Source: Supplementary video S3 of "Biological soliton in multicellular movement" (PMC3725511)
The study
The authors use mutants of the cellular slime mould Dictyostelium discoideum that lack chemotaxis. They ask how the cells of these mutants behave as a population when they starve, and compare them with the parental wild type XP55.

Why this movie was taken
It is the long time course of the non-chemotactic mutant KI-5 after its bacterial food, Klebsiella aerogenes, is exhausted. Amoebae were grown with the bacteria on a 9-cm 1/3 SM agar plate at 21°C; exhaustion was seen after about 2 days of incubation and filming followed. The view is a single panel at low magnification from a digital stereomicroscope (Olympus SZX12), with no fluorescent marker; the blue colour is not described as reporting anything. The recording covers 54 h, compressed to 36 s (361 frames, so about 9 min per frame). No clock or scale bar is seen in the first and last frames, and the scale of the movie is not stated.

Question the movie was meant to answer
What does the population of KI-5 cells do over the 54 h after food runs out; does any organisation appear, when, and how does it change with time?

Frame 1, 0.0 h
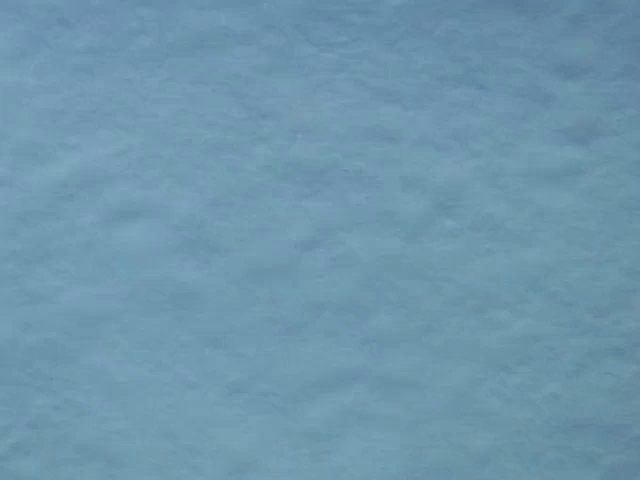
The system is a crowded sheet of *Dictyostelium* amoebae on agar that has eaten through its *Klebsiella* and is entering starvation. In wild-type cells, hunger switches off growth and turns on developmental genes. Cells then secrete pulses of cAMP, detect it through G-protein-coupled receptors, relay it to neighbours and crawl up the gradient by polarising actin at the front. These waves gather thousands of cells into streams and mounds, and adhesion molecules hold them together as they become slugs and fruiting bodies.

KI-5 cells lack chemotaxis, so this route to aggregation should be closed. The movie asks whether starving cells that cannot follow a chemical gradient stay disordered, or whether motility, contact between cells or local crowding can still organise them.

For now the population shows no organisation. The lawn is continuous, with only faint, irregular mottling and no streams, mounds, clear zones or repeated spacing. With no label, contrast presumably comes from how the layer's thickness and surface scatter light, so the mottling probably reflects slight unevenness in cell density or leftover bacteria and slime. Single amoebae, roughly 10 µm across, are not resolved, so this frame cannot say whether they are already moving.

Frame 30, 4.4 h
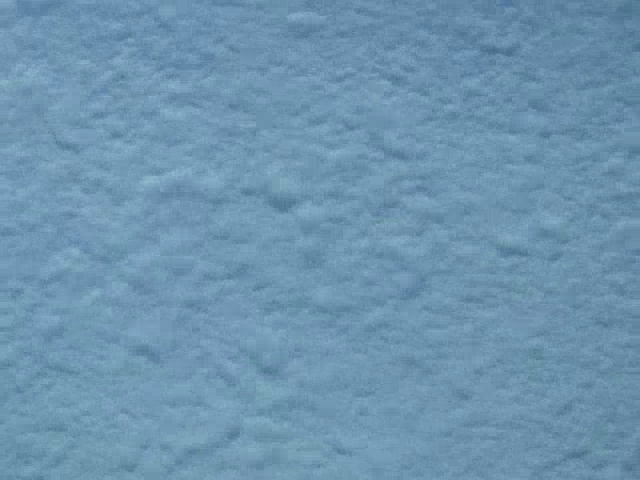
The starving sheet is starting to gather its cells into local heaps, and a few of these already travel, though there is no long-range order. The smooth layer becomes finely grained from about 1.5 to 2 h, and by about 3 h small bumps and short, crooked ridges with shaded sides cover the field. That relief is still there at 4.4 h. It appears nearly everywhere rather than spreading from centres, and no streams form, as expected if cells cannot follow a cAMP gradient.

Most small bumps change too fast to be matched, but from about 2.3 h one larger heap near the upper edge slides steadily away from it for over an hour, at about 8% of the field's width per hour. Cells probably crawl at random, stick where they collide, and then share a heading within the larger clumps. In wild-type cells, the calcium-dependent adhesion protein DdCAD-1 rises early in starvation; whether KI-5 does the same is not shown here. Consumption of the last bacteria, or drying of the slime, could also roughen the surface.

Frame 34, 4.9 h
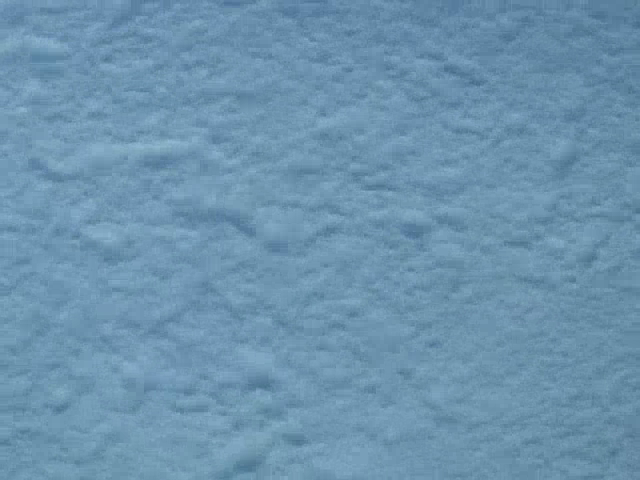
The starving cells increasingly move as groups: some local heaps have lengthened into ridges that travel. In the upper left, a short crest becomes a ridge spanning about a quarter of the field by 4.9 h, while it drifts toward the upper edge. Just beside it, a shaded edge of another clump joins into a crooked front and shifts the opposite way. Elsewhere the fine relief keeps rearranging, with no common direction, no streams converging on a centre and no mounds.

Cells probably keep crawling while in contact, and adhesion or crowding may align neighbours so that a ridge advances together; no cAMP gradient is needed for that. However, a ridge could also be a travelling zone of crowding through which cells pass, and single cells are not resolved to distinguish these.

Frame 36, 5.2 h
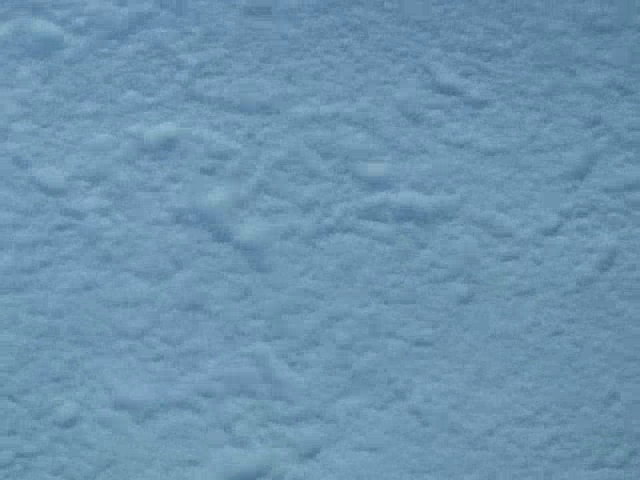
The starving cells reshape their groups within minutes: ridges thin, break and gather again, so no lasting aggregate is being built. The long ridge at upper left is still whole at 5.1 h, then loses its middle by 5.2 h, leaving a compact heap at one end and a smaller one at the other. Meanwhile, in a flatter area near the centre, cells pile into a new rounded heap, and a small clump just below it lengthens into a ridge. The crooked front between these sites persists and shifts slightly.

In other work, KI cells crawl at roughly 20 µm per minute (PMC7213982), so about 18 minutes is probably long enough for crawling alone to remodel a group. A ridge may split when adhesion fails to hold cells heading different ways, though cells could instead have spread into a thinner layer; whether cells pass from one group to another is not resolved. Neighbouring groups draw in no streams and share no direction, so organisation remains local.

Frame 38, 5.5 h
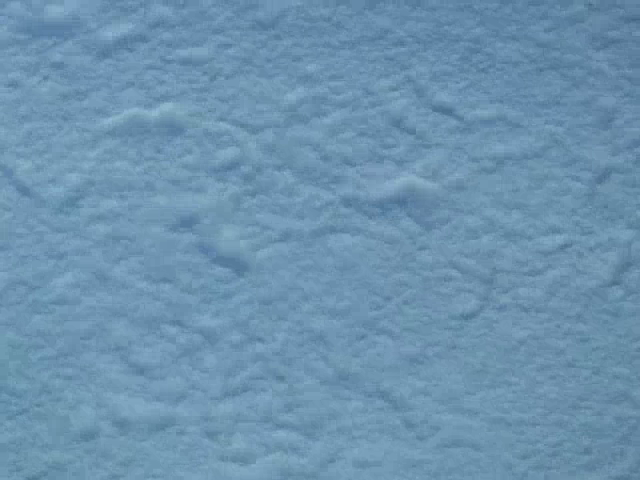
The starving cells are both merging into larger groups and splitting apart. The compact heap left when the upper-left ridge broke up regains length by 5.5 h: it is a curved ridge again and has advanced toward the upper edge. In the centre, the new rounded heap and the ridge just below it give way to one compact mound by 5.4 h, probably by fusion. That mound then spreads into a broad crest. The crooked front instead divides into two shaded segments, the lower one still shifting away from the advancing ridge.

The surroundings of the upper-left heap dispersed, but the group itself kept travelling. Cells probably join where groups collide and hold on by adhesion, while contact keeps neighbours moving the same way. This would let a ridge maintain its heading without a cAMP gradient, though a moving zone of crowding remains possible. No streams feed the central mound, and headings still differ between groups, so order remains local.

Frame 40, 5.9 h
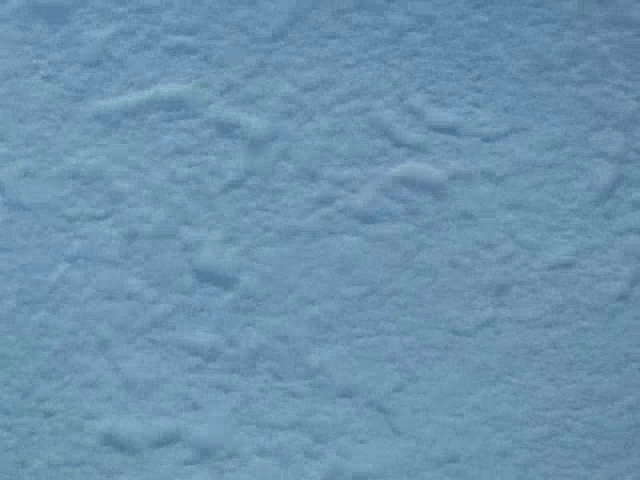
Several starving groups hold their headings for another 18 minutes, so travel in a fixed direction now looks like a stable property of a group, though still not of the whole sheet. The upper-left ridge advances again toward the upper edge, lengthening into a smoother arc. The lower segment of the crooked front keeps moving the opposite way as a shorter, compact edge, while its upper segment fades into the sheet. The central crest contracts into a compact mound that shifts slightly in the same direction as the ridge, and to its upper right, short edges join into a longer curved front.

Ridges going one way show a lit leading side and the opposing front a shaded one, which suggests that cells are piled steeply at the front whichever way a group goes. Contact between cells, with those behind pressing on or following those ahead, could probably maintain this polarity without chemotaxis. Whether the same cells stay in the front remains unresolved.

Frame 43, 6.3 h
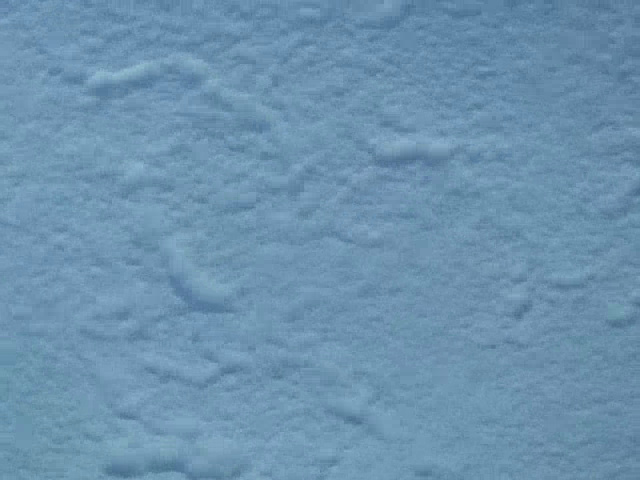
Travelling groups are now meeting head-on, which tests whether a group keeps its identity on contact. The central mound and the curved front beyond it close on each other, touch as a crossed pair of ridges by 6.1 h, and by 6.3 h only one straight, broader ridge remains there. The cells may have fused through adhesion, or the groups may be part-way through passing one another; the next frames should show whether an opposing front re-emerges.

Away from the collision, headings persist. The upper-left ridge briefly gains an arm along its trailing flank, which then fades as the main crest keeps advancing. The opposing front lengthens into a crescent bulging forward, and lower-left clumps join into a scalloped front moving the same way. Growth during travel suggests that a front recruits cells from the sheet it crosses, probably by contact, while others drop off behind. Rapid turnover would favour a moving crowding zone over a fixed cluster, but single cells are unresolved.

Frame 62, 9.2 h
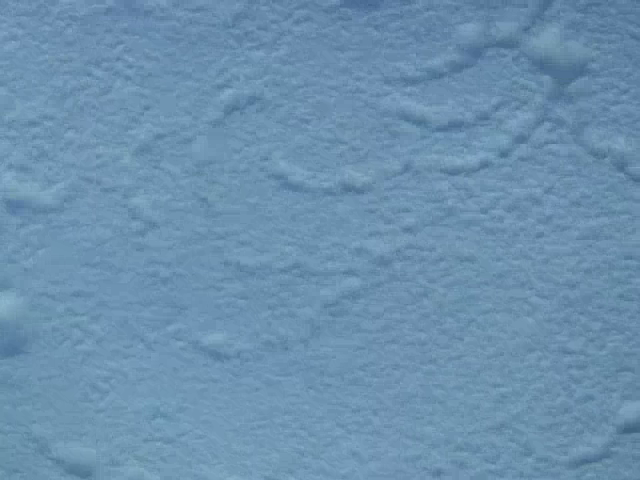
The travelling groups have become long, curved fronts that sweep across the starving sheet, and two of them pass through one another. The ridge from the earlier collision keeps advancing toward the upper edge at an unchanged pace, with a faint edge parting from it the other way at about 6.8 h. At 7.65 h it meets a front coming from that edge, and the two overlap as one thick ridge. By 7.95 h there are again two, one continuing toward the upper edge and one away from it, each on its original course. Exchange of cells at the overlap cannot be excluded.

The front that came through becomes the first of several arcs that then advance from the upper right one behind another, and by 9.2 h a thick mound sits where several arms meet, probably because cells pile up at such junctions. The upper-left arc leaves the field by about 8.2 h. The opposing crescent breaks near 7.2 h: one part widens into a forward-bulging arc and the other thickens into a mound, each still travelling outward.

Fine-grained sheet remains behind the fronts, so they do not sweep up every cell. In other work on KI cells, cells enter a band at its front and leave at its back (PMC7213982), which would let fronts widen and meet without jamming.

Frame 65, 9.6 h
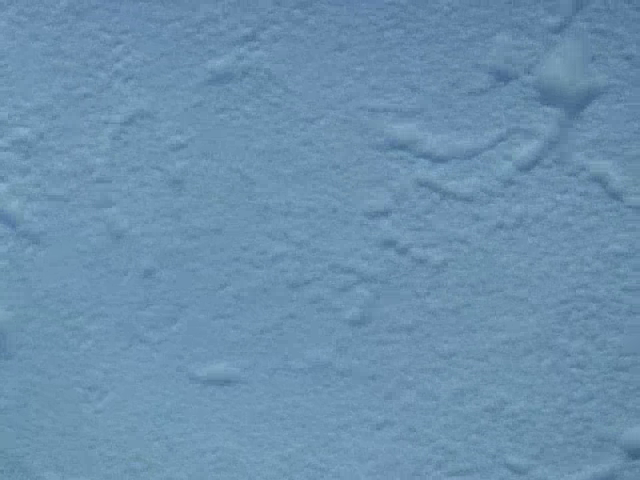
The starving cells keep rebuilding their fronts as these travel: one arc gathers and lengthens while the one ahead of it comes apart, so a front's advance does not guarantee that it holds together. Near the upper-right mound, the following arc moves steadily away from the upper edge and grows into one smooth crest, linking by 9.6 h to an arm below the mound. The leading arc loses its far end from 9.3 h and is left as short segments, with small clumps scattered ahead.

The mound persists and travels the same way as the arcs, with arms still attached and at about the same speed, close to 10% of the field's width per hour. A thick pile and a thin arc thus advance alike, as would be expected if speed comes from the cells' own crawling. The mound probably marks where fronts meet and cells pile up, although whether the same cells stay in it is unknown. Elsewhere, a short ridge still heads toward the upper edge, while a lower-left group contracts into a compact spindle moving the opposite way.

Neighbouring fronts thus share headings locally, but the sheet does not. Failing cell contacts or cells lost to the sheet could explain the break-up; neither is resolved.

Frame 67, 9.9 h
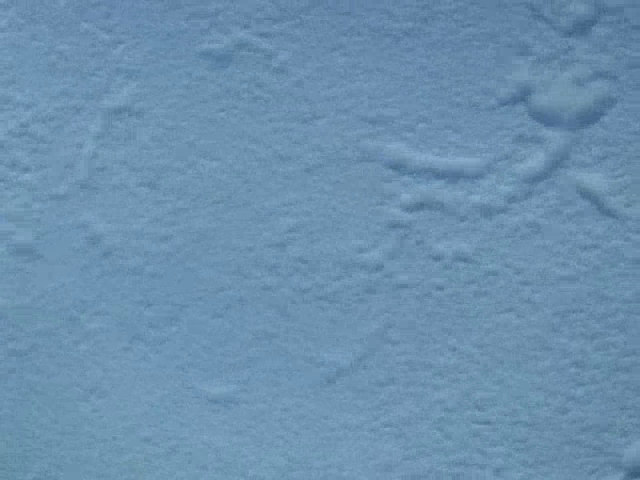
The densest group now travels as one compact body. The upper-right mound changes from a pointed, many-armed junction into a broad, rounded crescent with a steep forward edge, and it keeps moving away from the upper edge as fast as the arc below it. Adhesion probably pulls the crowded cells into this compact shape while they keep pushing the same way. A second mound appears behind it where an arm had trailed; it may have travelled in or condensed from that arm.

The arc shortens into a thicker bar, and its link to the arm fades by 9.9 h, so that contact was temporary. The front ahead breaks into clumps. The lower-left spindle flattens into the sheet, while faint, thin fronts emerge at left and below the centre. Cells thus probably keep cycling between sheet and groups, though single-cell exchange remains unresolved.

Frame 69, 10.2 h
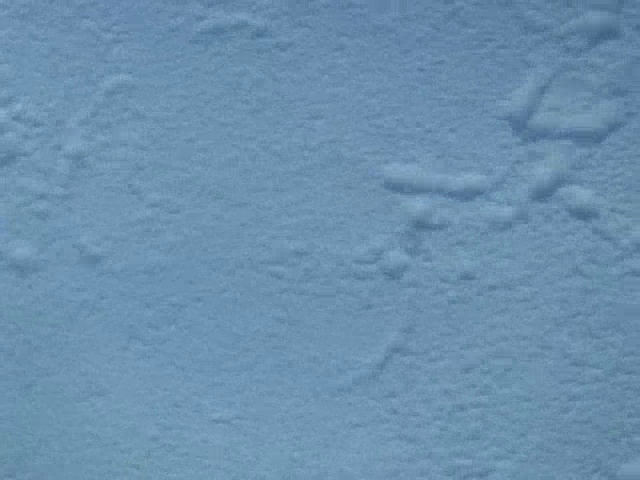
The crowded cells are redistributing into separate ridges, so even the densest group is compact only briefly. The upper-right mound keeps advancing away from the upper edge, but its rounded body flattens. By 10.2 h it has become a straighter forward crest and a narrow side arm meeting at a corner, with a lower area between them. Cells pushing in different directions could pull the pile apart, or two crowding zones that overlapped as a mound may be separating.

Ahead of it, the arm and scattered leading segments join into one curved front by 10.1 h, then break within about 9 minutes into a thick bar and smaller clumps. A neighbouring oblique ridge also rounds up. Contact can thus link groups rapidly, but adhesion probably pulls cells into compact clumps when links fail.

The smoother arc beside them stays intact and advances, the faint front below the centre keeps its heading, and another near the upper edge moves oppositely. Headings therefore outlast shapes.

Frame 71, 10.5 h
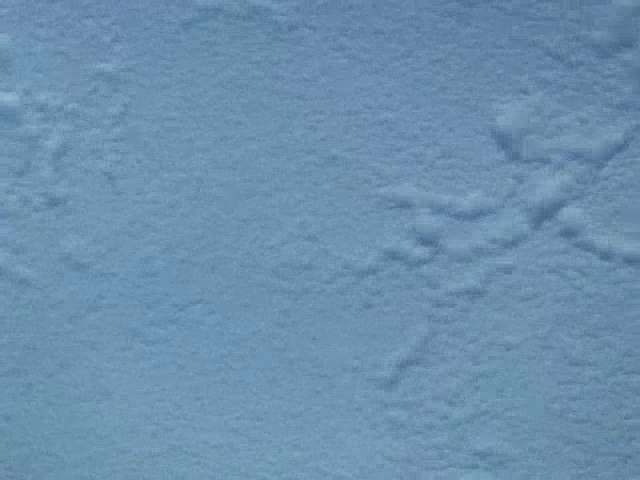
The starving cells are rebuilding long fronts from fragments, so the compact clumps at 10.2 h were a passing state. Ahead of the dense group, the oblique ridge lengthens by 10.4 h and lines up with small clumps, forming a scalloped, partly broken front by 10.5 h. The rounded clump beside it extends into a curved front reaching the edge of the field. Contact probably recruits nearby sheet cells and aligns them, though a moving crowding zone could do the same.

The dense group's side arm contracts into a pear-shaped body and nearly parts from the main crest, then spreads and meets it again. Its steep edge switches to the opposite flank, so its cells may have turned, or overlapping zones may have crossed.

The smoother arc advances but thins at one end, while the fronts near the upper edge and below the centre keep their separate headings. Order thus remains local.

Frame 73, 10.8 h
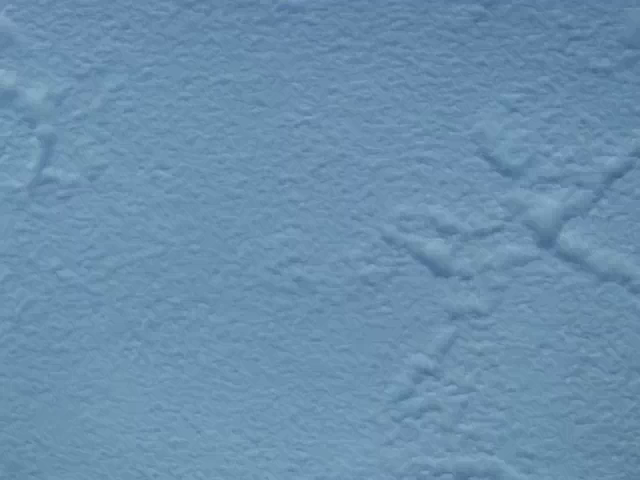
The starving cells are meeting along oblique fronts and piling up where these join, so the angular network on the right comes from collisions between moving groups, not streams feeding a centre. The oblique ridge ahead of the dense group closes on the neighbouring curved front by 10.7 h, and by 10.8 h they form a V with a thick, pointed mound at its tip. Beyond it, scattered clumps have consolidated into a second, smaller V. Both probably thicken because cells arrive from two directions and adhere, though overlapping crowding zones would look the same.

The dense group's crest opens in the middle: its outer half aligns with one arm of the new V, while the former side arm advances separately. Contact thus appears to exchange partners without stopping travel. The front below the centre advances but breaks into clumps. At the left margin, loose clumps line up into a narrow curved ridge, beside a heap moving inward.

The sharper grain across the sheet at 10.8 h probably reflects compression, not sudden roughening.

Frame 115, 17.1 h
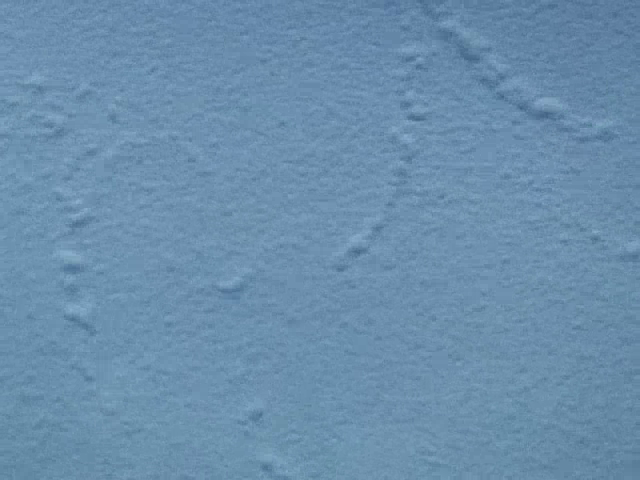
The starving sheet nearly flattens between two generations of fronts, but travel does not stop: thin fronts cross the quiet sheet and grow again. The network on the right advances away from the upper edge, still regrouping into ridges and a pointed mound by 12.9 h. By 14.0 h only remnants lie near the lower right, and the relief is lowest at about 15 h. Much of the network probably travelled out of view, while some groups dispersed into the sheet.

The group at the left margin, meanwhile, moves inward from about 11 h as a faint row of clumps. It can be followed at a steady pace of about 10% of the field's width per hour, and from about 14 h it thickens into a beaded, curved front still heading rightward. From about 12 h another faint front leaves the network's flank the opposite way and by 17.1 h is the beaded line nearing the left margin. A thicker front enters from the upper-right corner at about 15 h and converges with the beaded one.

Fronts thus keep their heading while almost invisible and gain cells from sheet that earlier groups had swept, which fits moving zones that cells join and leave. The beading probably reflects adhesion gathering cells into clumps that share a heading but are only loosely linked. The sheet has no lasting aggregation centres.

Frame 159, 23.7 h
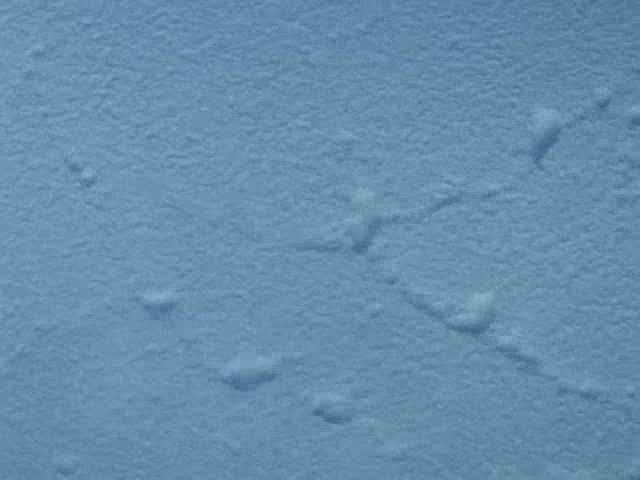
Opposing fronts again cross without stopping each other, now over a long stretch. The thick front and the beaded front touch at their upper ends at about 17.4 h, and the contact point moves down along them. At 19.4 h they form an X, with a lumpy mound at the crossing and beaded segments both behind and ahead of the thick front. Each keeps its course and pace, the thick front toward the lower left. By about 19.7 h an arm behind it links it to a second front arriving from the upper right.

Cells probably crowd briefly at a crossing, then resume their headings, guided by neighbours ahead. In other work, cells lacking the adhesion protein TgrB1 rarely follow one another by contact and form no travelling bands (PMC7213982), which this movie does not test. Exchange of cells between fronts remains possible.

A further front enters from the upper edge at about 20 h and joins the upper end of the second front at about 21 h. The resulting Y-shaped junction then advances away from that edge, so a junction is a moving meeting point, not a fixed aggregation centre. Ahead of it, the first front breaks up from 23.1 h into the separate clumps seen at 23.7 h.

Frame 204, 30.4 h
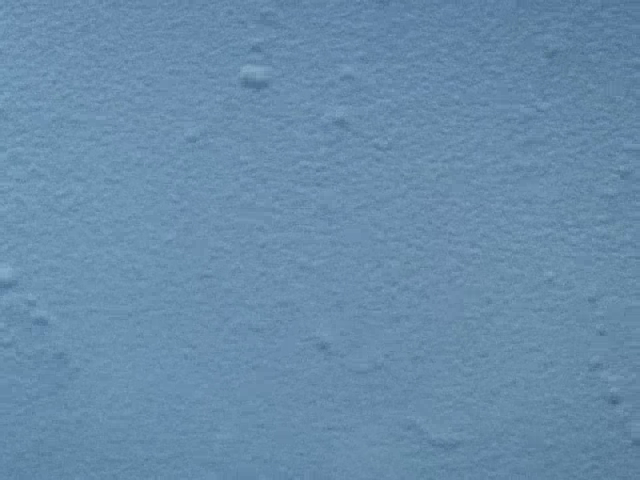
The starving cells clear this second network mainly by carrying it away, while weaker groups dissolve into the sheet. The Y-shaped junction and its arms keep advancing toward the lower edge, pass its thick mound beyond view and leave only a thin remnant at that edge by 28.2 h. The isolated clumps ahead have already gone, some probably out of view and others dispersed.

Behind the junction, cells line up from about 25 h in two roughly parallel beaded rows that move leftward at a nearly steady rate, about 9% of the field's width per hour, with little change in spacing even as they thin to a few clumps near the upper edge by 30.4 h. Neighbours probably share a heading through contact, and similar crawling speeds could preserve the gap without a relayed signal. Loss of cells to the sheet could explain the thinning.

The broad fronts are gone by 30.4 h, but travel is not: one oblique row of clumps has been entering from the left margin since about 29.5 h and another from the right since about 30 h, heading toward each other. The sheet has moved to sparser groups and is not exhausted. No mound has become fixed or developed into a fruiting body here.

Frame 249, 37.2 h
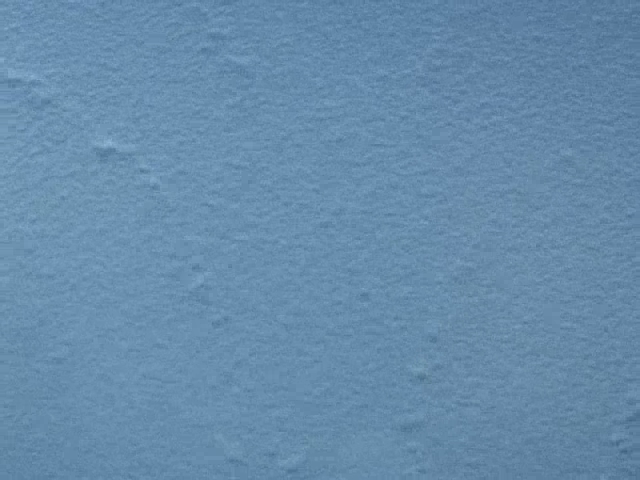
The starving cells still organise, but into sparser groups: loose rows of small clumps travel from both sides in place of the broad fronts and thick junctions seen earlier. The prominent mound near the upper edge drifts left with its row and is inconspicuous by about 32 h. The row that entered from the left crosses the lower field obliquely by 32.3 h, and a second follows it in from about 33 h. Two rows come the other way, entering from the right about 3 to 4 h apart. The second row on each side is the clearer.

Single clumps change too much to follow for long, but each row keeps a straight, steady course at about 9% of the field's width per hour in either direction. The first pair meets near mid-field at about 36 h and is not clear afterwards, while the second pair is still closing at 37.2 h. Cells in neighbouring clumps probably share a heading through contact, with too few recruits to fill the gaps. Lower cell density, energy depletion or weaker adhesion could each explain the thinner rows, and the movie cannot separate them.

The sharper grain at 36.0 h is probably compression, since it is gone by 37.2 h. No fixed aggregate or fruiting body has formed.

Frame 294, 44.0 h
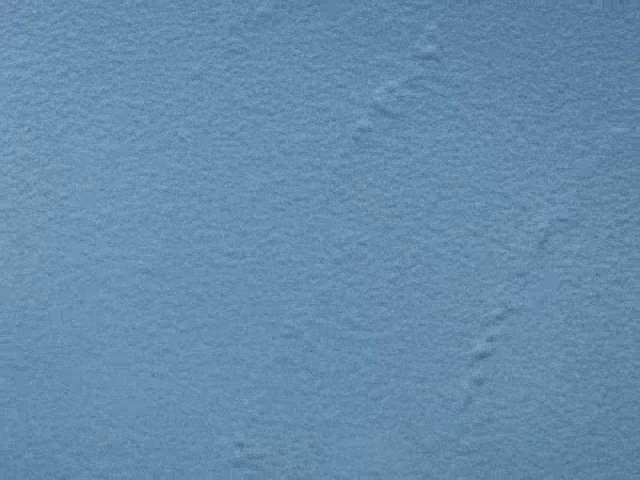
The starving cells still travel as long rows late in starvation, and after one more crossing a single direction takes over. A row from the left and one from the right meet near the lower edge at about 38.7 h, and their meeting point moves upward through a Y to an X by about 40.5 h. Both come out on their old headings without losing pace: a sparse remnant of the right-hand row can be followed leftward to about 42 h, and clumps of the left-hand row continue rightward to about 43.5 h, crossing the next row on the way. Both remnants thin, and no further row enters from the left. Sparse groups perhaps lose too many neighbours in collisions to re-form.

Two further rows follow from the right at a nearly steady speed, about a third of the field apart, passing the same place about 3.7 h apart. With the two before them, this makes four rows at intervals of about 3 to 4 h. Contact following could hold both heading and speed, though the movie doesn't show what sets the spacing; in other work on KI cells, headings align over time, probably through repeated collisions (PMC7213982). The leading row thins in its middle by 42.9 h, soon after the left-hand clumps crossed it there, so a crossing may cost it cells.

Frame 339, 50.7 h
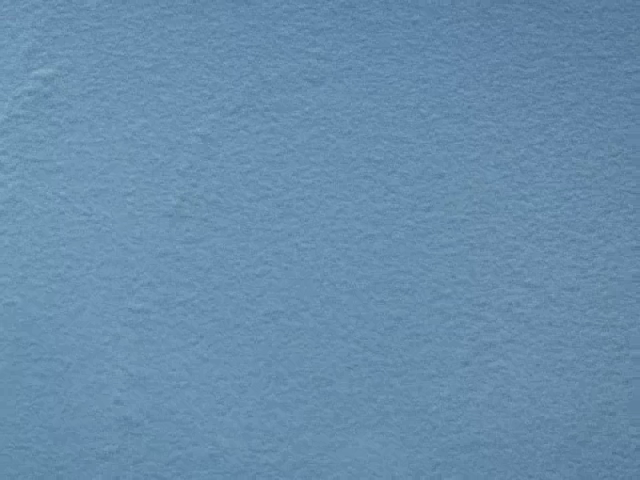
The last long rows hold their course for hours while losing cells, so collective travel is still possible near 50 h but a front is becoming harder to maintain. Both rows keep moving leftward at a nearly equal, steady pace of about 9% of the field's width per hour, about a third of the field apart. The leading row's middle regains clumps by 45 to 46 h, so a thinned stretch need not be a lasting break. Cells there probably gather again from the sheet and take the heading of neighbours they touch.

The leading row mostly travels out past the left margin, leaving a remnant there at 50.7 h. The second is a beaded arc at 49.5 h and thins to a faint one by 50.7 h, still in line and still advancing, so its cells are probably being lost to the sheet faster than others join. From about 47 h a third, much shorter row enters at lower right about 6 h behind the second, moves the same way at the same pace, and is almost lost by 50.7 h. Too few cells, spent energy reserves or weaker adhesion could each explain this. No fruiting body has formed.

